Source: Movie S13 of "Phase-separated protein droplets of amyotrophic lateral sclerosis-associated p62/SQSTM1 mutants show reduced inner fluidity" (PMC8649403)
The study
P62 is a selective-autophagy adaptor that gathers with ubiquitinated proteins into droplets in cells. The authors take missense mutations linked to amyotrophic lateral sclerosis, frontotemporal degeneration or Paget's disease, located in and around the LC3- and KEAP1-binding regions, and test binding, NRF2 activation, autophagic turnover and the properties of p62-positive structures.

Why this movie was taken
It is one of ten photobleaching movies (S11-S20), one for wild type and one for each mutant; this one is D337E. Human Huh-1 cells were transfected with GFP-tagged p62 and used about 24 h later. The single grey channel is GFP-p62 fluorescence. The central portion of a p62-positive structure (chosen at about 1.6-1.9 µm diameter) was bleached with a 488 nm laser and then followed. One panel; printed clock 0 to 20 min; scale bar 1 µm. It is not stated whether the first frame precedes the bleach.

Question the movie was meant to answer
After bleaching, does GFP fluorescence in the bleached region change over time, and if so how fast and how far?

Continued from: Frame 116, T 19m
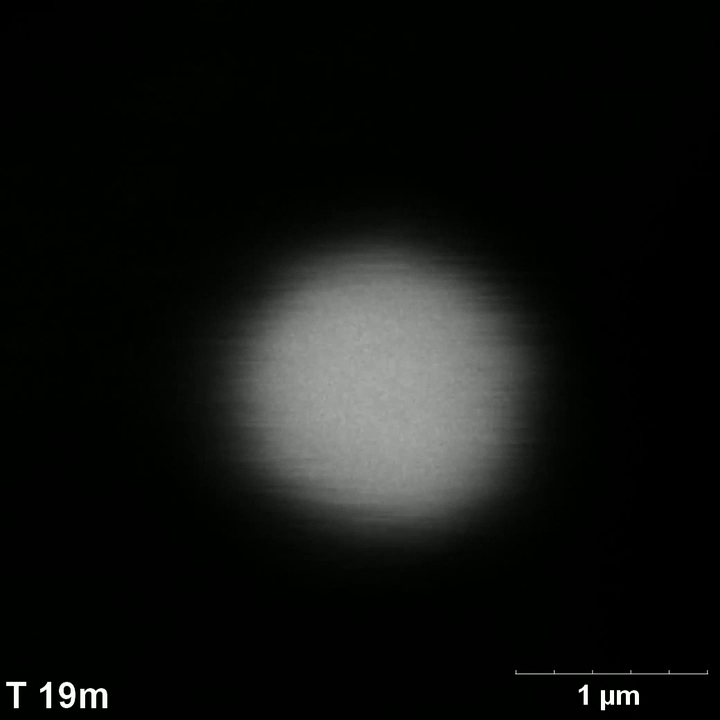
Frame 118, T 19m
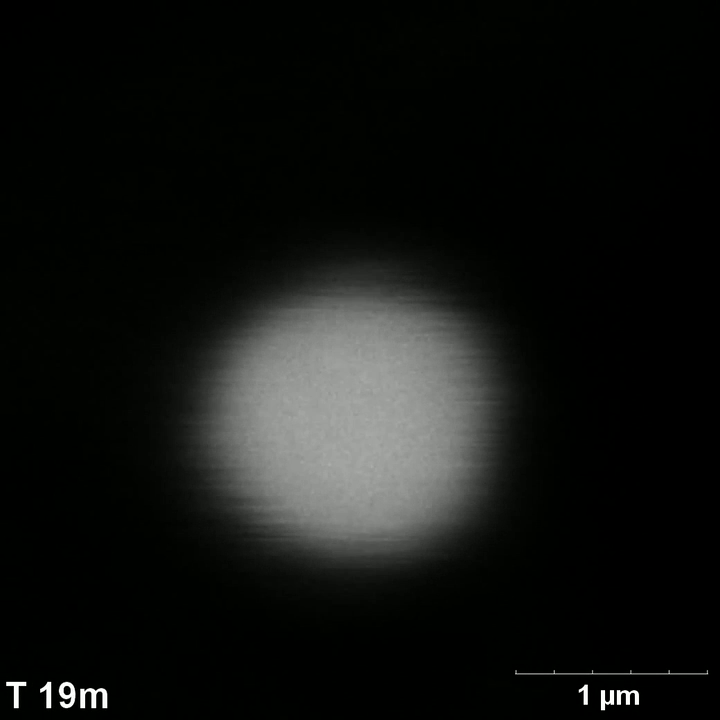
GFP-p62 D337E stays evenly mixed as the recording nears its end. No bleached core or brighter flank returns, and the interior is as bright as a moment ago, still below its pre-bleach level. This short interval adds no sign of net p62 entry from the cytosol, or of loss.

The body moved about a quarter of a micrometre as one unit, a somewhat larger step than those of the last few minutes but of a size seen before on the plateau. Cytoplasmic jostling probably drives it, though cell movement or stage drift would look the same. Its visible section kept its size and near-round form to within a few per cent, so the move neither squeezed nor tilted it visibly. With size and brightness both steady, nothing points to shrinkage or autophagic removal of p62.

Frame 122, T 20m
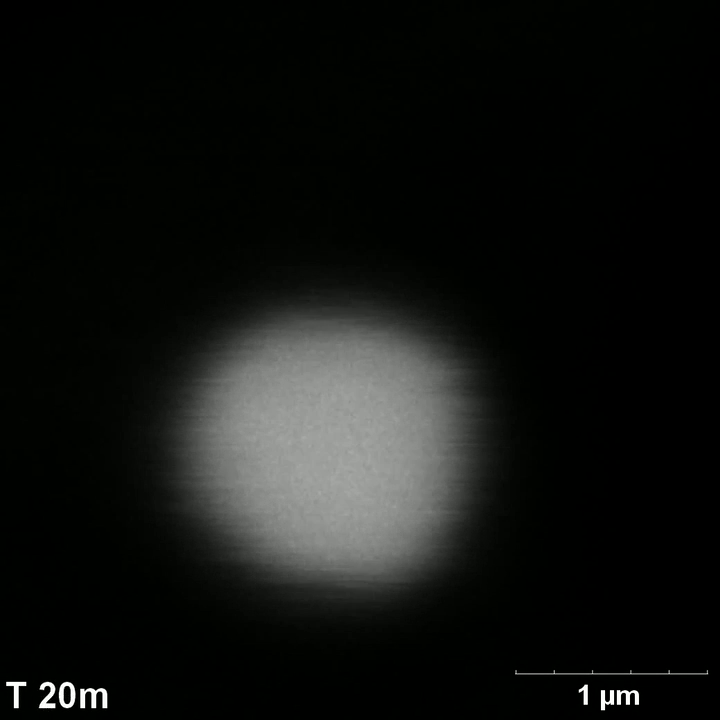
GFP-p62 D337E ends the recording mixed through the body: the interior is evenly bright, and no bleached core or bright flank remains. Brightness matches the previous frame and is still about 30% below the pre-bleach level. Over the whole movie, most of the refilling came within about five minutes and then levelled off, which supports a slow, viscous or gel-like condensate with mobile p62. The section's average brightness doubled after the bleach, almost all of it in the first nine minutes. In-plane mixing cannot do that, so p62 probably came from out-of-focus parts of the body or from the cytosol, before net supply became too small to see. The lasting shortfall most likely reflects bleached p62 retained and diluted among fluorescent molecules. A small immobile fraction cannot be excluded, and this movie alone cannot show whether D337E differs from wild type.

The body moved about 0.2 µm as one unit, almost all in the first half of the interval, then nearly stopped, as expected from cytoplasmic jostling or stage drift. Its outline stayed roundish with slightly blunt corners and no clear loss of size, so nothing here indicates dissolution or autophagic removal.

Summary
P62 polymerises through PB1 and binds ubiquitinated proteins through UBA, and this multivalent network condenses into droplets. Here GFP-p62 D337E formed one body about 1.3-1.5 µm across. The first frame is pre-bleach; in the next image, still at clock 0 min, the core was nearly black inside a shell dimmed to about half on average. Unbleached p62 then moved inward. The core passed half the typical shell brightness at about 1 min, reached roughly 90% between 5 and 6 min, and merged with its surroundings by about 9 min. Repeated unbinding and rebinding probably set this slow pace; GFP-p62 bodies in Huh-1 cells were earlier described as low-liquidity gels recovering in about 9 min (PMC7782522). The average brightness of the section doubled meanwhile, from about 35% to 70% of pre-bleach, so p62 probably also came from out-of-focus parts of the body or the cytosol. From 10 to 20 min the body stayed evenly bright, apart from a shaded flank and a brief dip of almost 30% near 13 min that was too quickly reversed to be loss of p62. Bleached p62 retained and diluted in the droplet would explain the lasting shortfall. The body was jostled and reshaped throughout, but it stayed whole, with no sign of dissolution or autophagic removal.

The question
Yes, fluorescence returns to the bleached core. The core rose from about 6% of its pre-bleach brightness to about 27% at 1 min, 35% at 2 min, 56% near 6 min and a plateau near 64%; half of this gain was reached at about 2 min. Relative to the shell, it stood at about one half at 1 min, two-thirds at 2 min and 90% by 5-6 min, and was indistinguishable by about 9 min. The section as a whole levelled off near 70% of pre-bleach and stayed there to 20 min. The movie clearly shows that p62 is mobile, but it answers how fast and how far only partly: the shell was bleached too, display values may not be linear, the body moved and perhaps tilted, images come only every 20 s, and this is one droplet. It cannot compare D337E with wild type. In the wild-type movie of the series the core evened out in about 3 min and the section returned to roughly 92%, but that droplet was about twice as large in section and kept much more unbleached p62, so the pair is not matched.

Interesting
1. Net brightening stopped when mixing did. The section gained brightness for about nine minutes and then stayed flat for another ten, still 30% short. This fits a limited unbleached reserve within the body above and below the plane, with slow exchange across the droplet boundary or a small cytosolic pool; early entry from the cytosol is also possible. Moderately sure; imaging bleach could hide slow entry, although the wild-type droplet lost little brightness late in its recording. Test: bleach whole droplets, with unbleached neighbours as controls.

2. The brighter flank opposite the off-centre hole outlasted most of the core's recovery, remaining until about 8 min, and turned with the body. It could simply reflect slow diffusion across the full width, or a less mobile region rich in ubiquitinated cargo. Low confidence in the second. Test: half-bleach droplets in three dimensions with a ubiquitin marker.

3. The outline shifted repeatedly between egg, dome and near-round shapes, sometimes between successive images. Neighbours may squeeze a soft droplet, or a non-spherical one may roll. Fairly sure of the changes, unsure of the cause. Test: fast volumetric imaging with organelle and cytoskeletal markers, with and without cytoskeletal inhibitors.

